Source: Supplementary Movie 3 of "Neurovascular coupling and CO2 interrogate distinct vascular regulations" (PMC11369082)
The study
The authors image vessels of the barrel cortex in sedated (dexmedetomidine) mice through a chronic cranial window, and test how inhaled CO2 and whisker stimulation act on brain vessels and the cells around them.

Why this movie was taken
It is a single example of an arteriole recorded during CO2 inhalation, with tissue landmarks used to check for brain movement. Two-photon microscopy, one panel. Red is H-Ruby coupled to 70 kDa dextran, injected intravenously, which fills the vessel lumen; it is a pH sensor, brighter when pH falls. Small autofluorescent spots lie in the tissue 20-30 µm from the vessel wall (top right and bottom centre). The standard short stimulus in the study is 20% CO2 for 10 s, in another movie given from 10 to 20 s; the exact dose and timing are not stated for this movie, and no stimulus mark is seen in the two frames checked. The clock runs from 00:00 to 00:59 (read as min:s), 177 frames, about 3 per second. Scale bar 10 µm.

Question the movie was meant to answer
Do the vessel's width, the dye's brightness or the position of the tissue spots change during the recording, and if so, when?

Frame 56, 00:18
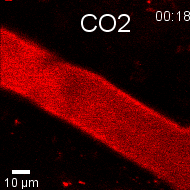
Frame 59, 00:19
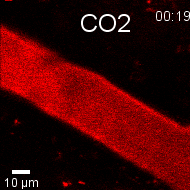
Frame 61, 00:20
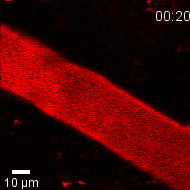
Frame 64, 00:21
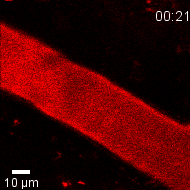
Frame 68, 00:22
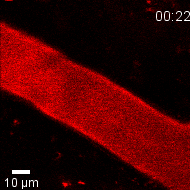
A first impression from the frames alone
A stationary dark island is uncovered in the plasma as the notch fills out, so part of the 'notch' may not be a true narrowing. Seen: before dilation the notch contains a dim zone that merges with the dark tissue outside (frames 41-51). As the arteriole widens, bright plasma appears on the tissue side of this zone. By frames 64-84 the zone is an isolated dark patch inside the lumen with a bright rim outside it. By eye it stays in almost the same place while the wall moves past it, and it rejoins the dim notch as the lumen narrows (about frames 92-106). The notes describe a different, mid-lumen patch and do not explain this one. Inference: a fixed structure over or in the vessel roof (an overlying cell, a crossing capillary, a fold or local constriction) may exclude or shadow the dye. If so, part of the resting notch is concealed lumen, and the 25-35% dilation given for the notched part is overestimated because plasma emerges from behind an obstruction. Alternatives are a red-cell-rich eddy that forms when the notch opens, or a ring of still-contracted muscle indenting the roof. The last would be a real regional difference in CO2 response.

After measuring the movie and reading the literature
Arteriole wall slides past a near-stationary dark patch
In the one vessel and one dilation filmed, the arteriole wall moves about 4 to 4.5 micrometres past a dim patch that shifts by 1.4 micrometres at most, so part of the resting dent is masked lumen and a half-maximum width at that spot overstates the dilation.

First, the limits. This is one vessel, one dilation and one trial. What causes the dim patch cannot be tested: there is no z-stack, wall label, second channel or repeat.

What is seen is clear. At rest the arteriole's upper wall has a shallow dent with a dim zone in it. As the vessel widens after CO2, bright plasma appears on the tissue side of that zone and leaves a dark island in frames 64-85; as the vessel narrows, the island rejoins the dent.

Does the island travel with the wall? Mostly not. The wall moves 7-8 px (4.0-4.5 µm) while the island's inner flank moves about 1-2.5 px, and tissue spots near the wall drift by up to 1.7 px. A dim mask held still in the image explains the lumen better than one carried with the radius in 33 of 33 comparisons. These are not independent, and the margin falls to 1.1-fold in the weakest. The method recognises synthetic wall-carried masks in 3 of 3, and does not favour a fixed mask in patch-free lumen. Two measurements run against a perfectly fixed mask: the small outward shift, and the brightening of the patch from about 0.60-0.64 to 0.69 of lumen at peak. A local focus change, suggested by some tissue spots dimming, could account for both.

The best reading is something nearly fixed over or against the vessel roof. A wall-attached muscle ring is less likely; an eddy created by the opening is unlikely, since the zone is there at rest. The object's identity is inference.

The first reader's consequence is partly right. A half-maximum width at the patch gives 29.5% dilation. Dividing out the mask gives about 22-23% with an upstream reference and about 27% with a downstream one; neighbouring stretches give 18.0% and 22.1%. With lower edge thresholds the excess is about 0-3 points. So the direction of the bias is supported, but its size is not settled. Most of the dent is real: its lowest point lies outside the patch and is unchanged. Dilation still varies gently along the vessel.

None of this undermines the paper, which measures pial vessels by line-scan and uses Movie 3 for timing and swelling. It discusses absorption and aberration as biases on brightness. Neither of the two other movies repeats the effect. Occlusion from above is known for two-photon brightness. What remains is a small caution about edge thresholds, of modest interest.

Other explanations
1. Wall-attached feature such as a contracted muscle ring: should move about 5-6 px with the radius; observed 0-2.5 px, and the model test goes against it in 33 of 33. About 15%. A dimple pinned from outside belongs to the best explanation.
2. Red-cell eddy or stagnant pocket: one formed only on opening is unlikely, because the zone is there at rest; a permanent pocket is not excluded. About 8%. Needs line scans, not available.
3. Local focus or shape change: several weak tissue spots dim at peak (for example 55 to 39 and 52 to 29 grey levels) while a bright distant spot stays at 97-106. It could explain the residual shift and brightening but not a zone present at rest. About 7% as the whole cause.
4. Noise or splicing: excluded.

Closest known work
Nearest opened: PMC12119086 (passages). Vessels in the light cone above the focal plane change two-photon brightness and leave putative vessel shadows. Same: obstruction above the plane. Different: it biases cell and neuropil brightness, not lumen width, and the obstruction itself changes size.
PMC11369082 (source, passages opened): haemoglobin absorption and aberration bias dye brightness; no diameter error discussed.
PMC3938546 (passages): half-height widths averaged over 3-5 segments at least 100 µm apart, which would dilute such a local error; no shadow in the passages read.
PMC6971292 (not opened, abstract only): precapillary sphincters, true constrictions at a different site.
Left as new: one example in which a near-fixed mask at the lumen edge makes half-maximum dilation depend on the threshold. Searches found no closer report.

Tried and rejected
Automatic hole-finding outside frames 64-85 locked onto small specks, so patch centres could not be followed through the whole movie. The mid-lumen patch as a stationary control gave 0-3.5 px with jitter of the same size, so it is not used. Some lower edges in a check were caught by the scale-bar label and were recomputed. A single corrected value of 22.7% at half-maximum was too firm: a downstream reference gives about 27%. The idea that the whole notch is hidden lumen is rejected: outside the patch the concavity is unchanged.

